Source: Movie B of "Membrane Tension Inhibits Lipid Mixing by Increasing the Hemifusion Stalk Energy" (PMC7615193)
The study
No cells are used. The authors hold a giant unilamellar vesicle (GUV) by micropipette suction, which sets its membrane tension, and use optical tweezers to push a membrane-coated polystyrene bead (3.15 µm across) against it with a force of about 11 pN. They test how tension relates to the delay between contact and lipid mixing. Both membranes are DOPC:cholesterol:DOPS 50:30:20; calcium (8.3 mM) is added to start hemifusion.

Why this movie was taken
It compares one aspirated GUV at two tensions, 0.026 mN/m (top panel) and 0.068 mN/m (bottom panel). These are confocal scans. Red is the lipid dye Rhodamine-PE, put in the GUV membrane; the GUV is the large curved outline at left and the bead lies to its right. The bead coat carried Oregon Green, which is not displayed. Playback is 12 times real speed; no running clock or scale bar is visible in the frames supplied. Arrowheads and τ (delay time) labels are author annotations.

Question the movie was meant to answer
Does red lipid dye appear on the bead after contact, and does its timing differ between the two tensions?

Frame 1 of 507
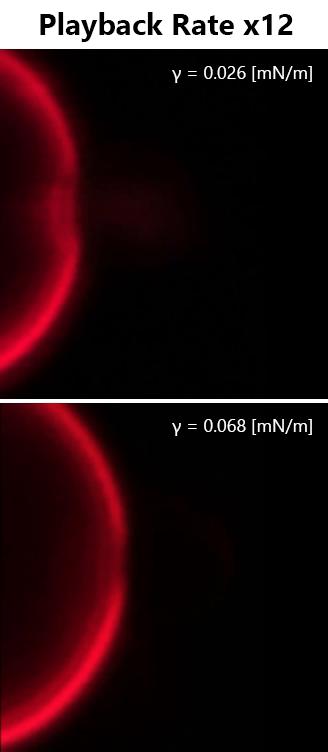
This is a cell-free model of the first step of membrane fusion. A giant vesicle, its tension set by pipette suction, is pressed by a trapped bead carrying a bilayer of the same lipids. The negatively charged DOPS headgroups and the water bound to them normally keep two such bilayers apart. In other PS-containing membranes, calcium bridges and dehydrates these headgroups, so that the facing leaflets can join in a hemifusion stalk. Rhodamine-PE, placed only in the vesicle, could then diffuse onto the bead, so its arrival there reports lipid mixing, though it cannot by itself separate hemifusion from full fusion. The experiment asks whether tension changes the wait before that merger: tension could ease the lipid rearrangement by stretching the bilayer, but it also resists the indentation that creates contact area.

Both pairs appear to be already pressed together but not yet mixed. The softer vesicle (0.026 mN/m) is flattened and slightly dented toward its interior where the bead pushes, while the tenser one (0.068 mN/m) is only slightly flattened, as expected for a similar force. Rhodamine-PE outlines both vesicles, and neither bead has a bright shell. The faint haze at the beads is probably background or scattered light, and serves as the baseline for judging dye transfer.

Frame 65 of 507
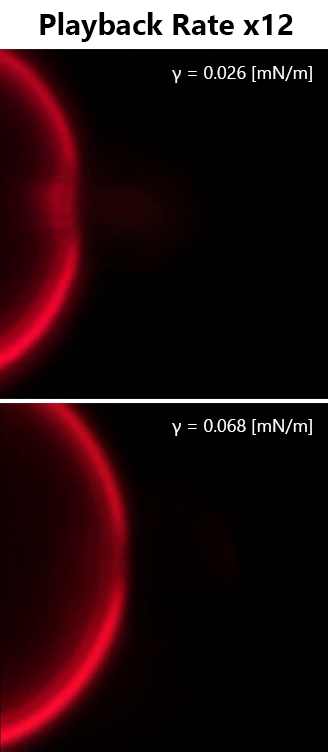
Both membrane pairs remain pressed together but unmerged, so the wait before lipid mixing continues at both tensions. Neither bead gains a Rhodamine-PE shell. In fluid bilayers like these, lipids typically diffuse about a square micrometre or more per second, so a lasting open stalk should label a 3 µm bead within seconds to tens of seconds. Its absence suggests that no such connection has formed, although calcium may already be bridging and dehydrating the DOPS headgroups, which this dye cannot show.

The softer vesicle keeps its dent, and its blurred contact patch shifts slightly from moment to moment. This is probably thermal undulation of a slack membrane plus jiggling of the trapped bead. The tenser vesicle is pressed slightly deeper in the first few scans, then its contact moves back outward by less than a tenth of a micrometre and stays put, as if bead and membrane were settling into force balance. After that it holds the steadier outline. A very faint patch lies on the far side of its bead, but dye crossing a stalk would enter from the contact side, so this is more likely light refracted by the bead.

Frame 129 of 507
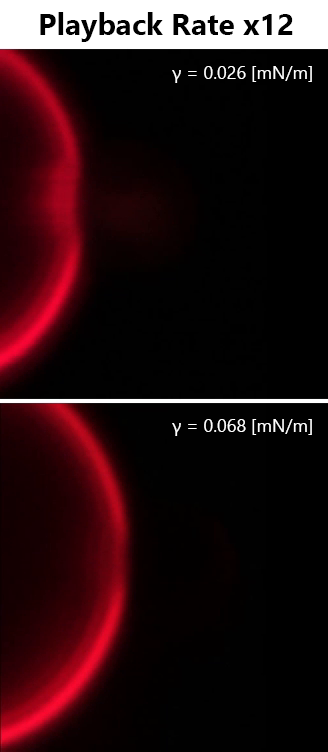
Neither membrane pair has merged yet: no Rhodamine-PE shell grows from the contact side of either bead. The softer vesicle's dent neither deepens nor widens steadily, and its blurred contact patch flickers in shape. At this resolution, pushing force and membrane tension therefore look balanced in both pairs, so the wait is probably not for the contact to spread. More likely it reflects a molecular barrier: a few facing lipids must shed their remaining water and tilt or splay together into a stalk, a rare, thermally driven event.

One slow change does occur in the softer pair. The vesicle edge creeps a few hundredths of a micrometre toward the bead, and the contact patch brightens by about a tenth while the free membrane hardly changes. Because the bead beside it gains nothing, this is probably the pressed membrane shifting in the focal plane, not dye transfer.

The tenser vesicle keeps its slight flattening, and the faint patch on the far side of its bead dims. Dye entering through a stalk should accumulate, so this supports the earlier reading of stray or refracted light. With both pairs still waiting, the movie does not yet show which tension gives the shorter delay.

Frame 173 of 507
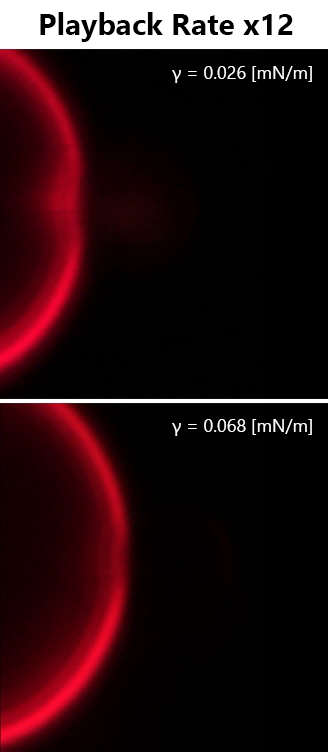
Neither membrane pair has merged, so both are still waiting for a hemifusion stalk: no Rhodamine-PE spreads onto either bead from the contact side. The haze at the softer vesicle's bead stays level, although even one lasting stalk should keep feeding dye across.

The softer vesicle's contact patch broadens, gains an abrupt edge, then narrows again, while the dent keeps its depth. A bright, striped body also appears against the inner face of the membrane just beside the contact. Over the next few scans it turns up farther from the contact as a thinner streak, and then it is gone. Something that changes place between scans is probably a small internal vesicle or lipid clump drifting past, with movement during the line-by-line scan making the stripes and sharp edges. A brief fold of slack membrane is also possible. Dye on the bead does not change with it, so it is unlikely to be a fusion intermediate. The tenser vesicle, with less spare area, keeps its smooth, slightly flattened outline.

The faint patch beyond the tenser vesicle's bead now looks more like a thin arc, but it does not brighten. Stray or refracted light remains likelier than transferred dye, though a trace of dye cannot be excluded.

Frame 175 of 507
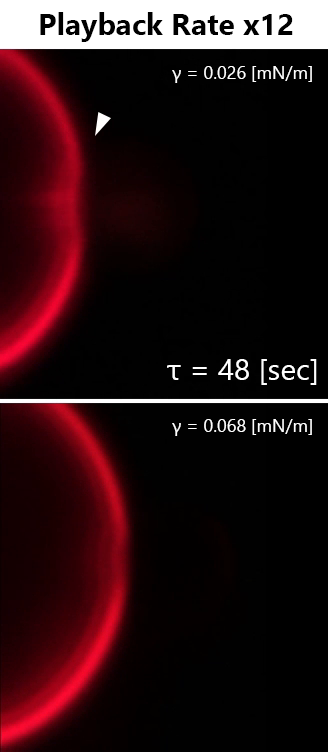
The softer vesicle has probably just formed its first hemifusion stalk, but this rests on the authors' mark more than on visible dye. They score lipid mixing at a delay of 48 s and point to the edge of the contact, where the bead's membrane curves away from the vesicle. That is where Rhodamine-PE crossing a stalk should first emerge. No distinct shell is visible there yet, and the haze over the bead is essentially unchanged. A new stalk is only nanometres wide, so the first dye molecules to cross would be few and hidden by the bright vesicle membrane beside them. Steady brightening that spreads around the bead from this edge would confirm the merger.

The dent does not change abruptly, and its blurred patch only narrows within its usual flicker, so any merger is local and does not need a visible change in shape. The tenser pair remains unmarked and unchanged, with no dye at its contact edge.

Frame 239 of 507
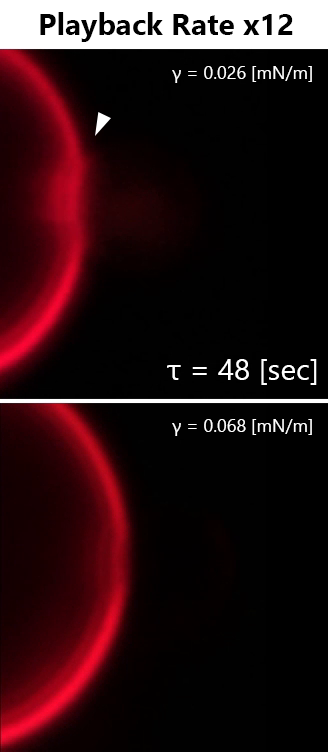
The softer pair is now passing lipid: Rhodamine-PE begins to accumulate just outside both contact edges soon after the authors' mark and rises steadily. By the end of the interval the signal there is about twice its starting level, while the haze just outside the free membrane does not rise. The gain is equal at the two edges and strongest next to the contact, as expected for dye that enters through the contact and spreads outward. To the eye it is still only a small outward shoulder on the outline at each edge, with no shell around the bead.

The spread is slow. A narrow or short-lived stalk would limit the flow, and hemifusion would pass dye only between the outer leaflets. Friction with the polystyrene may also slow lipids in the bead's bilayer, so my earlier estimate of labelling within seconds was probably too optimistic.

The dent stays, and the contact patch widens and narrows without a lasting trend in size, giving no sign that the merged area is expanding. The tenser pair shows no clear dye at its contact edges, and its faint far-side arc still does not build up.

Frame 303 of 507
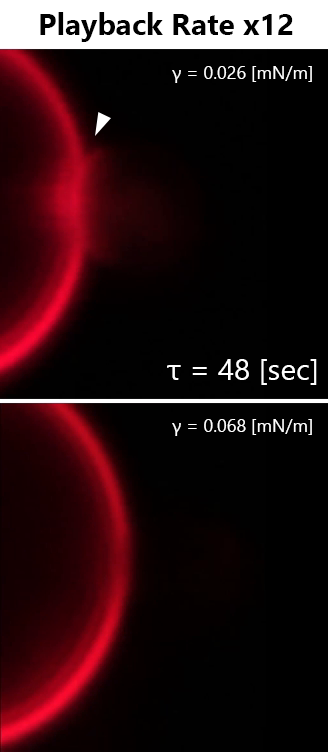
The softer vesicle now visibly passes lipid to the bead: Rhodamine-PE extends from both edges of the contact as short horns that lengthen steadily along the bead's curve, and the signal over the bead beside the contact strengthens. The signal outside the contact edges nearly doubles again over this interval, at a constant pace. Growth at both edges fits dye creeping outward from the contact. The slow spread suggests a narrow connection or lipids dragging on the polystyrene, and it cannot separate hemifusion from full fusion. The dent persists, so lipids mix without the contact collapsing.

The tenser vesicle gains a slight excess of signal just outside its unmarked contact edge, and then more weakly at the other. This may be the first dye to cross, but it is too small to be sure. Late in the interval its flattening drops by about a third from one scan to the next. In the same scan its contact dims, and the bead's far-side arc turns into a diffuse patch lying slightly closer to the vesicle. Because bead and contact change together, the bead most likely shifted in depth or the focus did. A change in adhesion is possible.

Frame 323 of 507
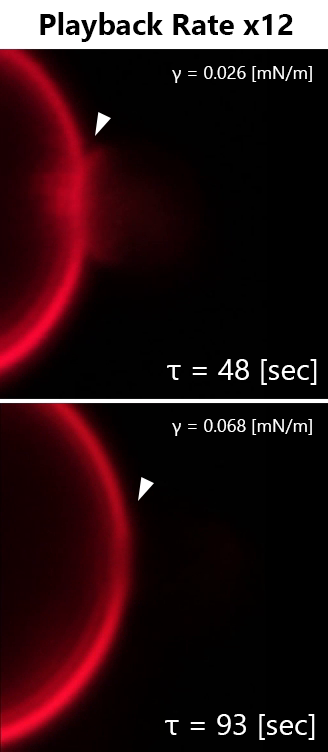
The authors now score the tenser vesicle as merging with its bead, at a delay of 93 s, and a small dye signal begins to support them. Rhodamine-PE just outside both contact edges is slightly above its earlier level and edging up, though no horn stands out by eye and the far-side patch stays faint. The abrupt loss of flattening came shortly before this mark. A shift of the bead or focus explains it best, but a new membrane connection pulling the vesicle toward the bead is also possible.

The scored wait is about twice the softer vesicle's 48 s. A tenser membrane resists indentation, so the same push probably gives less contact area and fewer places for a stalk to start. Stalk formation is a chance event, though, and one run at each tension cannot establish a trend.

The softer pair's horns keep lengthening at both contact edges at the same steady pace as before, so its connection stays open.

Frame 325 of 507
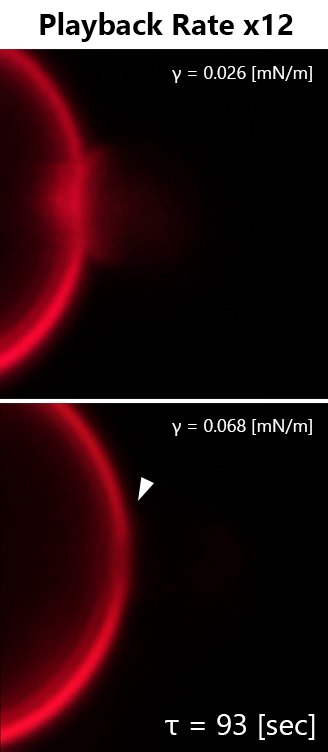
Neither membrane pair changes measurably over this interval, which lasts under a second of real time. The softer vesicle stays connected to its bead: Rhodamine-PE still extends from both contact edges as short horns, and the small changes in the horns, the haze and the blurred contact patch are no larger than scan-to-scan flicker. The authors' 48 s mark disappears here, but the dye that supports it remains, so its removal does not mean the stalk has closed.

The tenser vesicle, recently scored as merging, keeps only a slight excess of dye outside its contact edges, with no horn visible by eye, and the faint far-side patch does not build up. So short an interval cannot test slow transfer. Horns growing from this contact would confirm the merger; if the excess stays level, the merger will rest mainly on the authors' score.

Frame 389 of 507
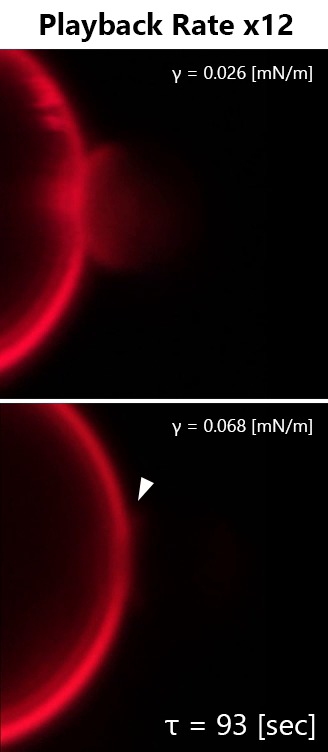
Both vesicles are now passing lipid to their beads. In the softer pair the Rhodamine-PE horns at both contact edges become longer and clearer along the bead's curve, and the signal over the bead strengthens most beside the contact, fading toward a far side that stays nearly dark. That gradient fits slow spread from the merged zone, limited by lipid drag or a narrow connection.

In the tenser pair the signal just outside both contact edges rises steadily through the interval, and by the end it forms a small faint shoulder on the outline at each edge, strongest at the marked one. The far-side patch does not rise with it, so this is dye entering at the contact and good support for the 93 s score. The vesicle stays less flattened than before its abrupt rounding, so transfer proceeds without further visible change in contact shape.

Late in the interval a bright, ragged body appears at several places along the inner face of the softer membrane, first on one side of the contact, then close beside the other edge, then farther away. It moves between scans, so it is probably a small internal vesicle or lipid clump drifting inside the vesicle, not a fusion product.

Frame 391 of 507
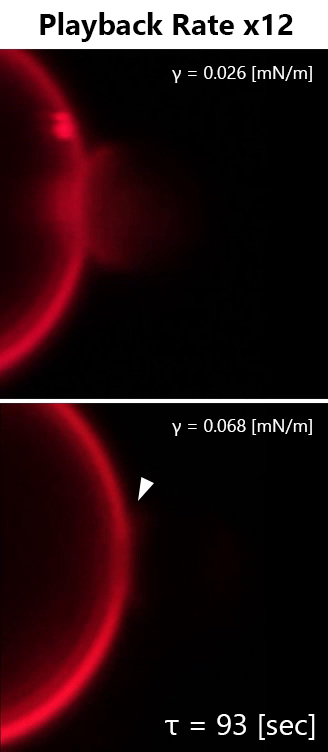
The softer vesicle stays connected to its bead, and the only clear change is inside it. The ragged body on the inner face of its membrane becomes a compact, brighter double spot from one scan to the next, within a second of real time. Something that rearranges this fast is probably a small internal vesicle or lipid clump tumbling or drifting through the focal plane, with its stripes produced by movement during the line scan. A briefly folded piece of slack membrane is also possible, but the dye on the bead does not respond to it, which argues against a fusion product.

The Rhodamine-PE horns and the signal over the bead look weaker, but the vesicle's membrane and the haze inside it dim by the same fraction, about a sixth. The whole picture was therefore most likely rescaled to the unusually bright spot; dye has not left the bead and the stalk has not closed.

The tenser pair is unchanged over this single scan: the faint signal at its contact edges is held, so the support gathered so far for its merger stands.

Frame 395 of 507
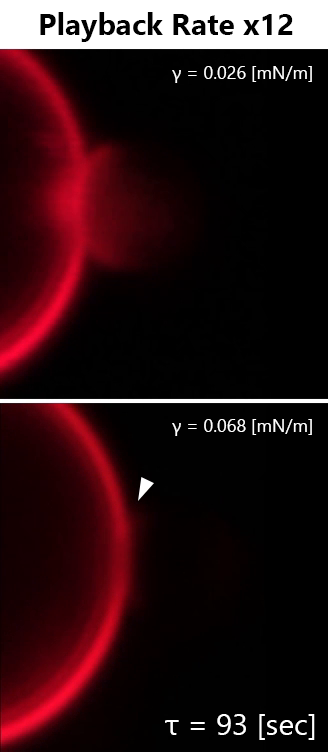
The softer vesicle stays connected to its bead, and the bright body inside it has left the imaged plane or moved out of view. The compact double spot is gone between one scan and the next, leaving only faint streaks just inside the membrane. A loose internal vesicle or lipid clump drifting away would do this; a briefly folded piece of slack membrane relaxing is less likely but possible. Either way, the contact did not change with it, which further argues against a fusion product.

As the spot vanishes, the vesicle membrane, the contact patch and the Rhodamine-PE on the bead all return together to their earlier brightness. The horns keep their length, so this is not a burst of lipid transfer. It confirms that the brief dimming came from display scaling to the brightest object.

The tenser pair holds the same faint signal at both contact edges. Two scans are too short to show its slow growth.

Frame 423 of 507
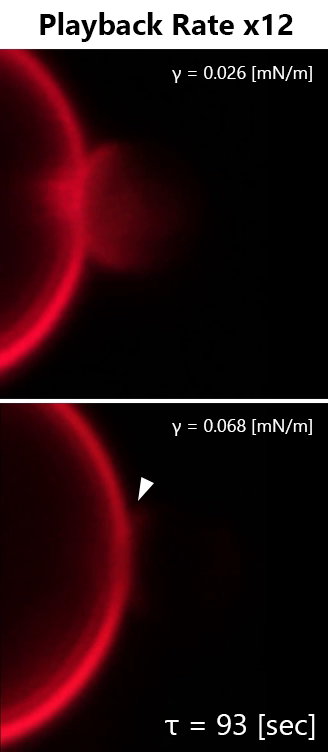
The tenser vesicle continues to pass lipid to its bead. Rhodamine-PE just outside both contact edges keeps rising well beyond its scan-to-scan flicker and now forms two short, faint horns curving onto the bead, the one at the marked edge stronger, as the softer pair's dye did at first. The far-side patch does not build up alongside it, so the signal fits entry from the contact and makes the case for merger strong.

The softer vesicle stays connected, but its horns lengthen more slowly than before, while dye continues to fill in over the bead beside the contact. The edge signal may be nearing a balance between supply from the vesicle and spread around the bead; lipid drag would have the same effect.

A bright band appears several times beside the softer contact, first at one side, later as a stripe and then faintly at the other side, each time gone within a scan or two. This is probably the internal body drifting past, or slack membrane folding during the scan. Dye transfer does not jump with it, so a fusion intermediate remains unlikely.

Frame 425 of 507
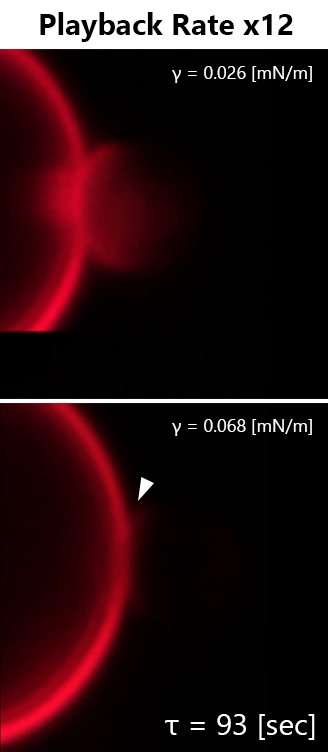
Neither pair visibly changes its connection over this interval, which lasts under a second of real time. The softer vesicle has not ruptured or lost membrane: its lower part is missing because the scan stopped partway, cutting vesicle and background along one straight line, whereas a torn vesicle would lose tension and collapse as a whole. Above the cut its outline, the dent and the Rhodamine-PE horns are all intact.

This is probably the last scan of the softer pair, so a static picture from here on would not mean that transfer has stopped. If so, its recording ends with lipid mixing incomplete: dye is still strongest beside the contact and fades toward a nearly dark far side of the bead, as expected if a narrow connection or drag on the polystyrene limits the spread.

The tenser vesicle keeps its two faint horns at the contact edges. A single scan is too short to add to their growth, and the support for its merger stands.

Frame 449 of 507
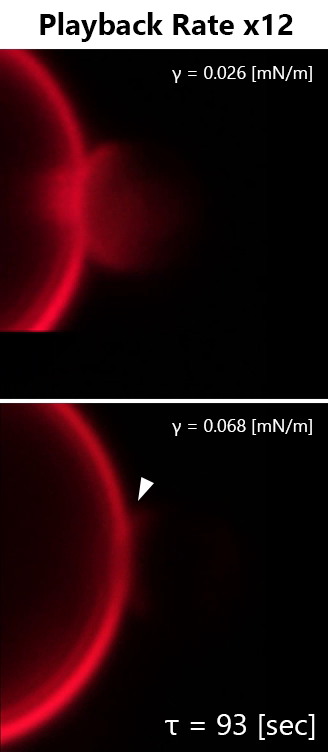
The tenser vesicle stays connected to its bead and keeps adding lipid at a slow, steady rate. Rhodamine-PE just outside both contact edges rises by about a tenth over these few seconds of real time, and the two short horns become slightly longer, the one beside the authors' mark remaining the stronger. The faint far-side arc still does not build up, so the dye is entering from the contact. The contact, less flattened than early in the movie, holds its shape, so mixing proceeds without a visible change in the balance between push and tension.

At the same interval after its own mark, the softer pair had clearer horns that reached farther along the bead. Measured against each vesicle's own membrane, the tenser bead carries roughly half as much dye. The tenser pair is therefore following a similar course more slowly, perhaps because its contact is smaller, though the two beads may also lie differently in the focal plane.

The softer pair's picture is now frozen, confirming that its recording has ended; it says nothing about later transfer.

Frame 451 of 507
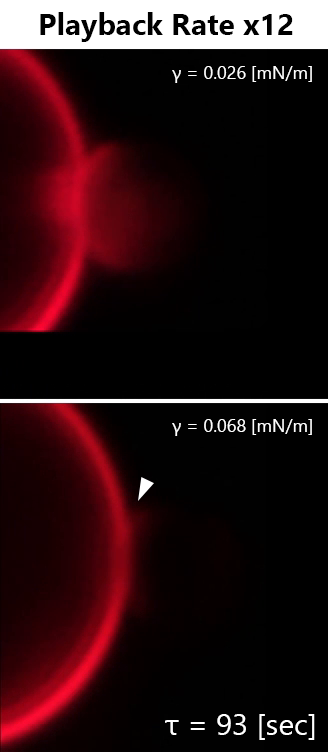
Neither pair visibly changes over this interval, which lasts under a second of real time. The tenser vesicle keeps the shape of its contact, and Rhodamine-PE still lies just outside both contact edges as two faint, short horns that neither lengthen nor brighten beyond flicker. That is too little time to test slow transfer, since the horns at both tensions took many seconds to grow. The pause therefore does not show that the tenser pair's connection has closed.

The faint far-side arc beyond the bead stays level as well, having shown no build-up while the horns grew. This fits stray or refracted light better than dye collecting on the bead. The softer pair's recording has already ended, so its unchanged horns and gradient say nothing about later lipid mixing.

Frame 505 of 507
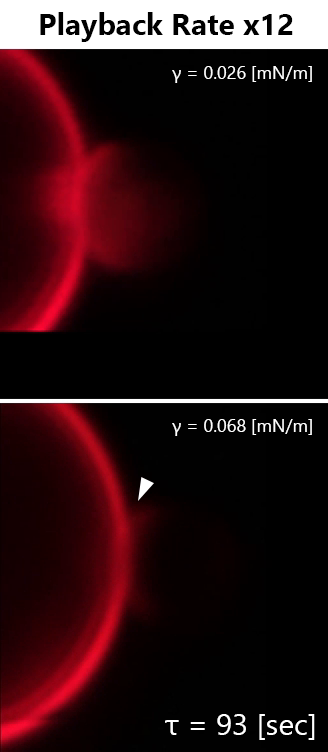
The tenser vesicle is now clearly passing lipid to its bead. Over the last interval, at most about 15 s of real time, both Rhodamine-PE horns brighten by roughly a fifth and reach farther along the bead, the one at the marked contact edge remaining the brighter. The growth is steady, stays anchored at both contact edges, and is not matched by the far-side arc, which fits slow entry through the contact. The vesicle keeps its slight flattening, so lipid mixes without the contact visibly opening or collapsing.

The movie therefore shows lipid mixing at both tensions, with more dye on the softer vesicle's bead than on the tenser one's at the same time after their marks. The delays themselves, 48 s and 93 s, remain the authors' scores, because first contact is not shown and the first trace of dye is too faint to date exactly. A longer wait at higher tension fits reduced contact area, but chance stalk formation could produce the same difference in one run each. Neither pair shows whether a full fusion pore formed. The softer pair's picture remains frozen.

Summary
In this cell-free system, tension and bead push set the shape of the contact, while calcium probably bridges and dehydrates the facing DOPS headgroups until a few lipids rearrange into a stalk. Rhodamine-PE, initially only in the vesicle, can then move onto the bead. Both pairs are already touching at the start, the softer vesicle dented and the tenser one slightly flattened. Since the softer pair is in contact at frame 1 and scored at 48 s in frame 174, each frame stands for at most about 0.28 s of real time; the times below are upper limits on that basis.

In the softer pair, dye begins to build up outside both contact edges within about 8 s of the mark, doubles the signal there by frame 239, and forms clear horns by frame 303. It then spreads over the bead as a gradient until scanning stops near frame 424, about 70 s after the mark. The tenser pair is scored at 93 s in frame 304. A trace of dye at its contact edges is measurable around that time, perhaps slightly earlier; shoulders are visible by frame 389, within 24 s, and both horns grow steadily to frame 505, within 56 s. Shortly before this mark the tenser contact loses about a third of its flattening in one scan, probably because bead or focus shifted. The data cannot distinguish hemifusion from full fusion.

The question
Yes, with limits. Rhodamine-PE reaches the bead at both tensions: strongly in the softer pair (frames 239, 303 and 423, against frame 1), weakly but steadily in the tenser pair (frames 389, 423 and 505). Dye appears earlier at lower tension: by frame 239 the softer pair has clearly gained dye while the tenser one has not. This agrees with the scored order, 48 s and 93 s, and the first dye lies close to both marks. I could not verify the delays themselves, because first contact is not shown. One run per tension cannot show that tension causes the difference, since stalk formation is a chance event. In a different assay, beads with low-tension membranes did not fuse within 100 s and tension was used to promote fusion (PMC4814778), so the direction of any tension effect may depend on whether contact area or lipid rearrangement is limiting.

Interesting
1. Dye on the softer bead stays strongest beside the contact, with the far side still nearly dark after tens of seconds. Lipids on 3 µm silica beads diffuse at a median of about 2 µm²/s, with a very wide spread (PMC11957375), which would even out dye within several seconds. The paper's companion movie, of a free vesicle at 20 mM calcium, shows a similar lasting gradient, so slow lipids on the polystyrene beads are a likely cause, though a narrow connection is not excluded. Photobleaching the bead's own lipid dye would measure its mobility.

2. At equal times after their marks, the tenser bead carries about half the dye of the softer one or less, relative to each vesicle's own membrane. Tension may shrink the contact or limit the number of stalks, beyond delaying the first. Confidence is moderate for the difference and low for the cause, because bead depth in the focal plane may differ. Repeats with matched contact area would test this.

3. The softer vesicle's dent persists while dye crosses; the outline only looks fuller because labelled bead membrane fills the margin. Lipid mixing therefore needs no large change of contact shape. Tracking bead position and trap force through the merger would show smaller movements.

